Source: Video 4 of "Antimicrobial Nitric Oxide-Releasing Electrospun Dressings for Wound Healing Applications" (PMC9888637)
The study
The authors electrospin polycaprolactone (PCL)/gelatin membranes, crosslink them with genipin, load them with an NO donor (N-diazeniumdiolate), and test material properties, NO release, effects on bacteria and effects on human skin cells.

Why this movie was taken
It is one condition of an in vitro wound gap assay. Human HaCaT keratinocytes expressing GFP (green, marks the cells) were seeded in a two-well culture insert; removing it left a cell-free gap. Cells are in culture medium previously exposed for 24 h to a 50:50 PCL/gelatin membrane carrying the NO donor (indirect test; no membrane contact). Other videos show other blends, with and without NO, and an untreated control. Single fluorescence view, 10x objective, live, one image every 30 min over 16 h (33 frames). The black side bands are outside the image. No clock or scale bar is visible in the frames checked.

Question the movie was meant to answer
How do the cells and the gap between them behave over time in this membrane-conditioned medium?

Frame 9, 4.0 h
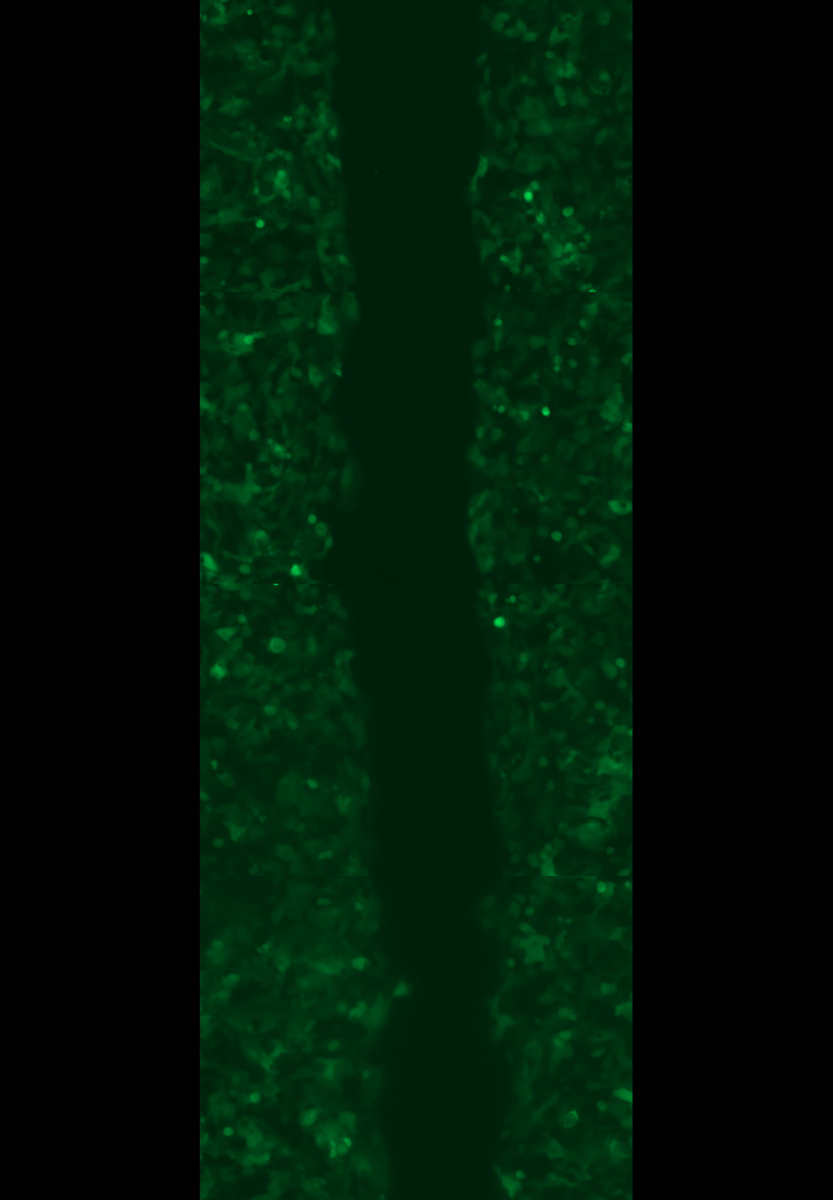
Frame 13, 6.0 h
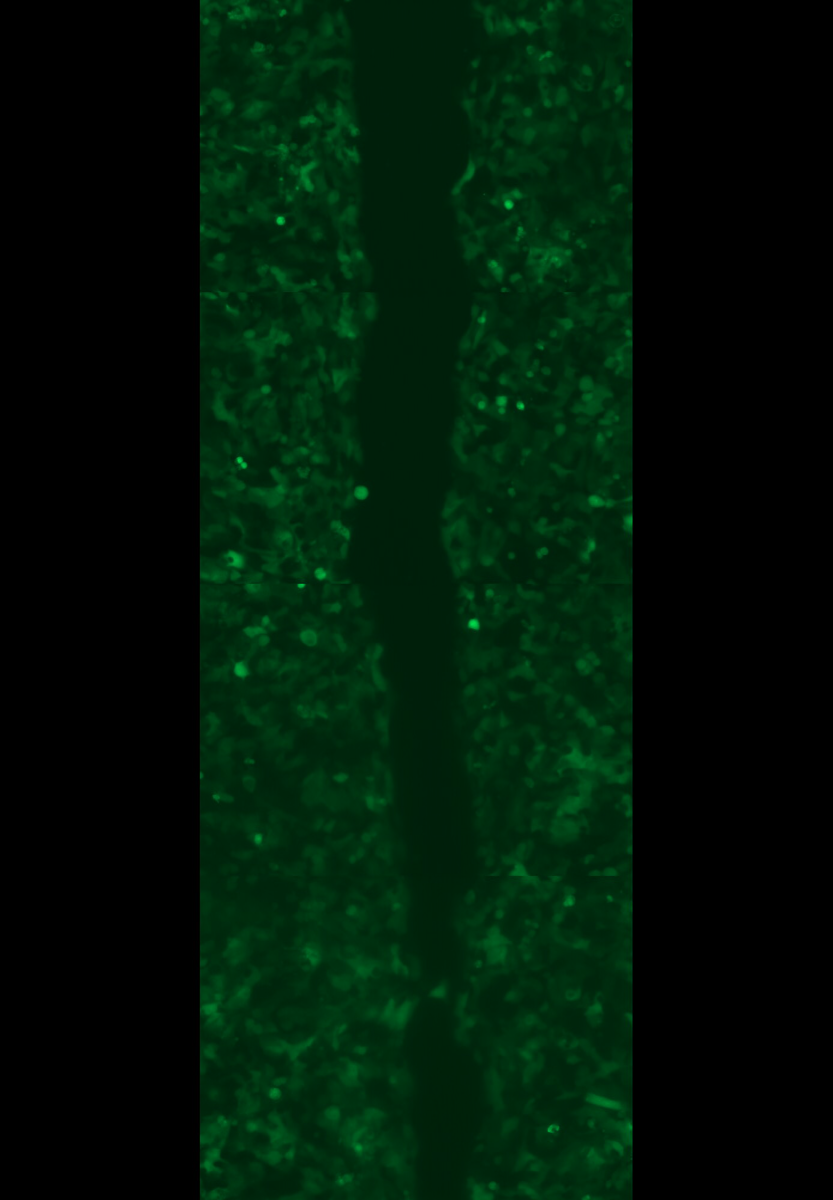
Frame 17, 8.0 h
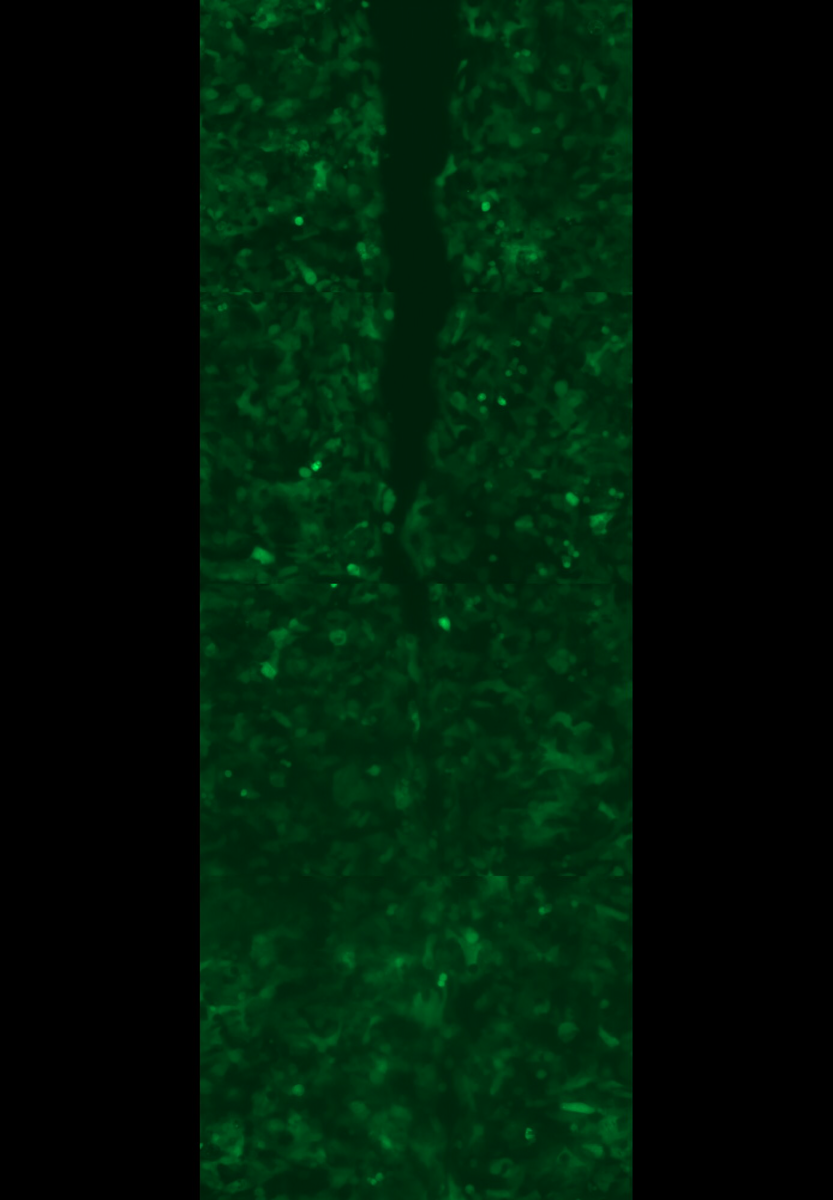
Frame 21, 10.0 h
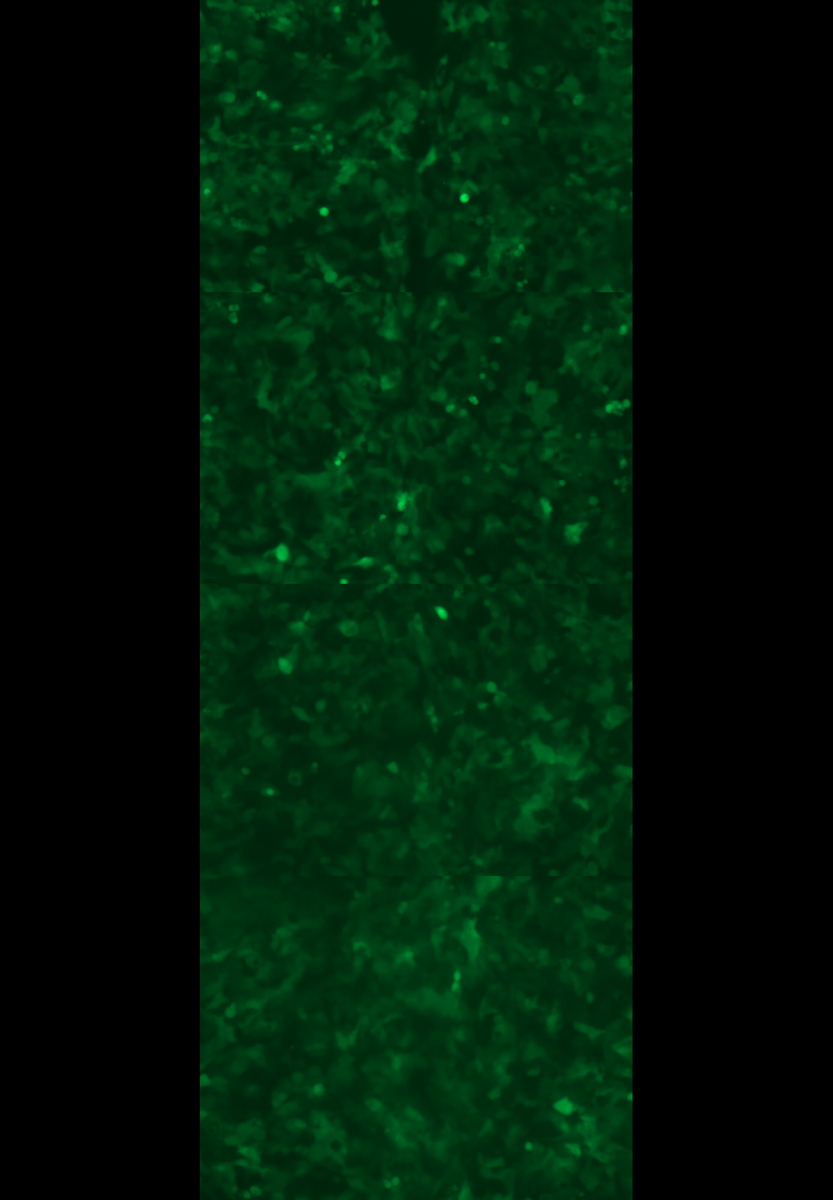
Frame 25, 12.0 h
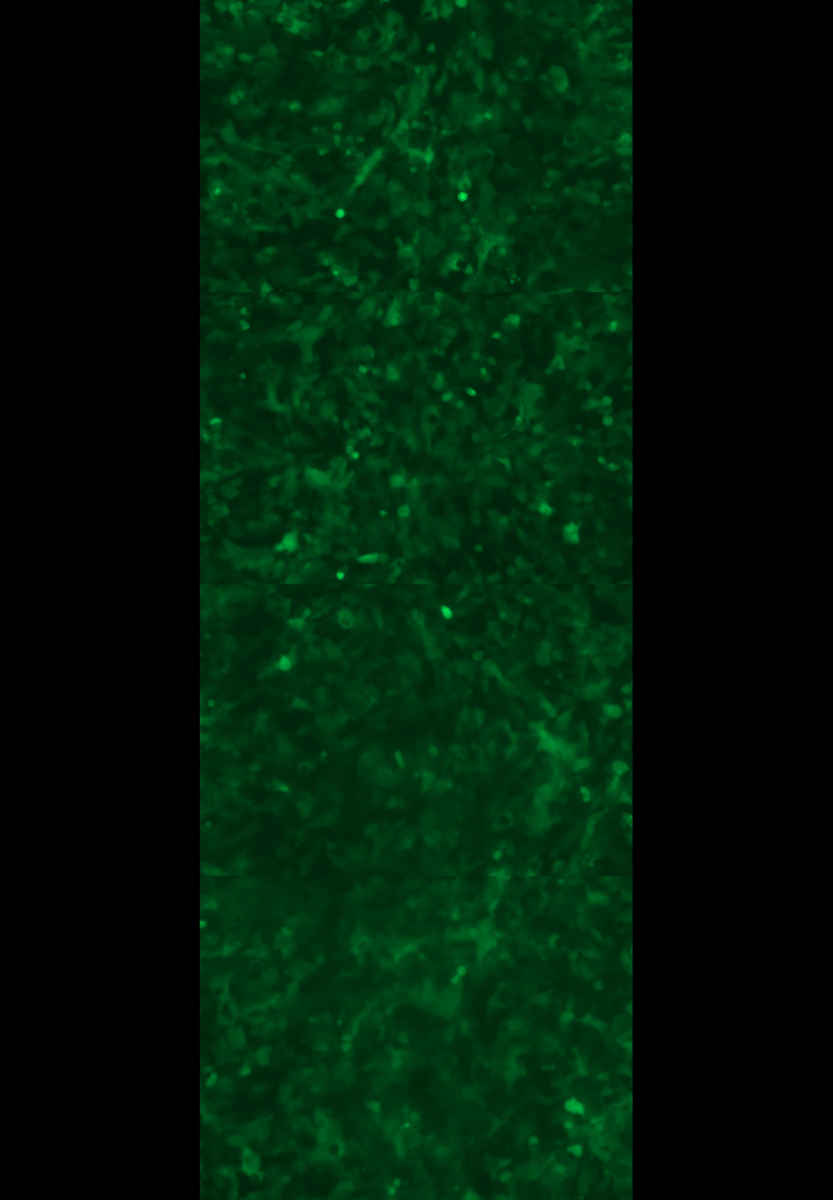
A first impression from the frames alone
Cells with GFP-excluding holes survive for hours, then contract or fragment. Seen: one bright cell has a distinct dark hole at about 4.5-6.5 h. The hole is lost to view by about 7 h, and what appears to be the same cell contracts at 12.5 h and breaks into knobs at 13.5 h. A second, rounded cell has a dim centre early, becomes a sharp hollow ring by 12.5 h and is in fragments at 13.0 h. Known: soluble GFP usually enters the nucleus, so an ordinary nucleus is a weak explanation for a dark centre. Inference: a large vacuole, an engulfed non-fluorescent cell (entosis or corpse uptake) or a thin central region could exclude GFP, and such inclusions might precede death.

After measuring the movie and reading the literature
Hollow skin cells: real, mixed fates, cause untested
Both skin cells with dark, fluorescence-free cavities in this movie did break apart, but a neighbour without a clear cavity died at the same time, and 7 of 9 cavity-bearing cells picked from four other movies did not contract or break up while they could be followed, so a cavity is not shown to foretell death.

What could not be tested comes first. Whether a cavity predicts death needs a blinded comparison with matched cavity-free cells. My attempt lost too many tracks, and no dye or z-stack exists to show what a cavity contains.

The observation itself holds, for two cells. Left of the gap, a bright spread keratinocyte (A) has a round dark hole about 11 um wide from 4.5 to 6.5 h. The hole slides to the rear edge, opens as a notch and is not seen from 8 h. The same cell, followed in every frame, contracts at 12.5 h (area 329 to 180 px, peak 167 to 255) and fragments from 13.5 h. A rounded cell (B) acquires an eccentric cavity by about 8 h, is a sharp ring at 12.5 h and is in pieces by 13-13.5 h. Stable neighbours argue against a focus or exposure jump.

The interpretation is partly supported. Vacuole-like cavities are more likely than nuclei. That they precede death is not shown. A neighbour without a comparable hole (C) contracted in the same half hour and also fragmented. Cavities occur in 4 of 4 other movies opened, including the untreated control and NO-free P50, so NO is not required for cavities. Of 11 hand-picked cavity cells, 4 contracted, rounded brightly or fragmented and 7 did not while followed. Against my reading: both main-movie cells died, and without the three late-onset cells the count is 4 of 8, so a raised risk remains open. Only A and B, 2 of 11, actually fragmented.

The most informative cell (E, in P50; one cell) starts as a bright ring around a fluorescent body. The body fades from 123 to 63 grey levels in 2 h, the ring from 130 to 103. The lumen then looks divided into smaller cavities, and the cell is still spread at 16 h. This fits an engulfed neighbour being digested, but it is faster than published entosis and unmarked. A and B show no inner fluorescent body; A's hole may even be a pocket at the cell edge.

The source paper's passages, Fig 11 and supplement do not describe any of this. Nearest in print is entosis in adherent epithelial cultures, with a statement that similar findings exist for HaCaT (PMC5624876); vacuolation with either survival or death is reviewed (PMC5342458). What remains is a few unmarked examples: correctly seen, over-read, and of low novelty.

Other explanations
1. Cavities raise death risk (first reader): for - 2 of 2 in the main movie, 4 of 8 early-onset cells overall; against - 7 of 11 did not while followed, A's hole was lost to view about 4.5 h before it contracted, and holeless C died alongside; no matched rate; 0.3.
2. Nucleus excluding GFP: for - a single ~11 um hole has nuclear size and no nuclear dye was used; against - P50 H's hole opens to a notch and vanishes while the cell stays spread, and E has three or more cavities; 0.1.
3. A's hole is a pocket at the cell edge or between two overlapping cells: for - it migrates to the rear edge and opens there, and the flanking process is dimmer; against - round and present for 2 h; 0.3 for A only.
4. Focus or stitching effect: against - stable sphere and holeless D at f25-27, A and B in separate tiles; 0.05. Slow focus differences between tiles remain possible.
5. B's final ring is part of dying: for - sharpest one frame before break-up; against - a cavity is already scored from about f17; 0.2 as sole cause.
6. NO-specific vacuolar death: for - the only 2 fragmenting cavity cells are in an NO movie; against - cavities occur in untreated control and P50, and neither P25/NO nor P75/NO showed a scored cavity cell dying (0 of 3); 0.07.
7. A shared local trigger: A and C contract and B rings in the same 30 min within about 100 px; 3 cells, one site, no chance test; 0.2.

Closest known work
NEAREST: PMC5624876 (opened, passages). Entosis in adherent A431 and MCF7 at a constant 1.5-2% of cells, inner cell in a large vacuole and then degraded (9 of 13 time-lapse cases); it says similar findings were described in HaCaT (its ref 49, not opened). Same: look of P50 cell E. Differs: E's inner GFP fades within about 2 h, faster than its stages (about 1, 7, 3, 3 and >24 h), and there are no markers here. Left as new: at most, single unmarked examples in migrating HaCaT sheets.
PMC7822940 (opened, passages): cites clearance of dead inner cells by entotic-vacuole fusion and fission; shows acidification in MCF10A. Resembles E's dividing lumen.
PMC5342458 (opened, passages): review; vacuolisation may be spontaneous, transient or irreversible, adaptive or lethal. Covers both fates seen.
PMC11059358 (opened, passages): entosis review; disrupted cytokinesis can be lethal to hosts.
PMC7864402 (opened, passages): normal epithelial cells take up dead homotypic cells.
PMC5505699 (abstract only): mitotic entosis in adherent cells.

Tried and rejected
Hole filling found only cell B at f26 and missed the visible cell A, so its negatives were discarded. The ring score recovered A (f11-14) and B in the frames checked but also fires on gaps between cells. Its tracks of 3 or more frames were 11 in the main movie against 89 (P25/NO), 95 (P50), 60 (control) and 59 (P75/NO). These are not cavity counts and do not support a claim that cavities are commoner with or without NO; an earlier wording to that effect is withdrawn. A check returned nothing and was rerun as 16. Tracking the 30 brightest blobs lost or merged several, so there is no holeless death rate. A global focus or exposure step at f26 was tested and rejected. Fates were judged by eye, by one unblinded reader, with cells chosen from the top-scoring tracks. No calls remained for further tests.

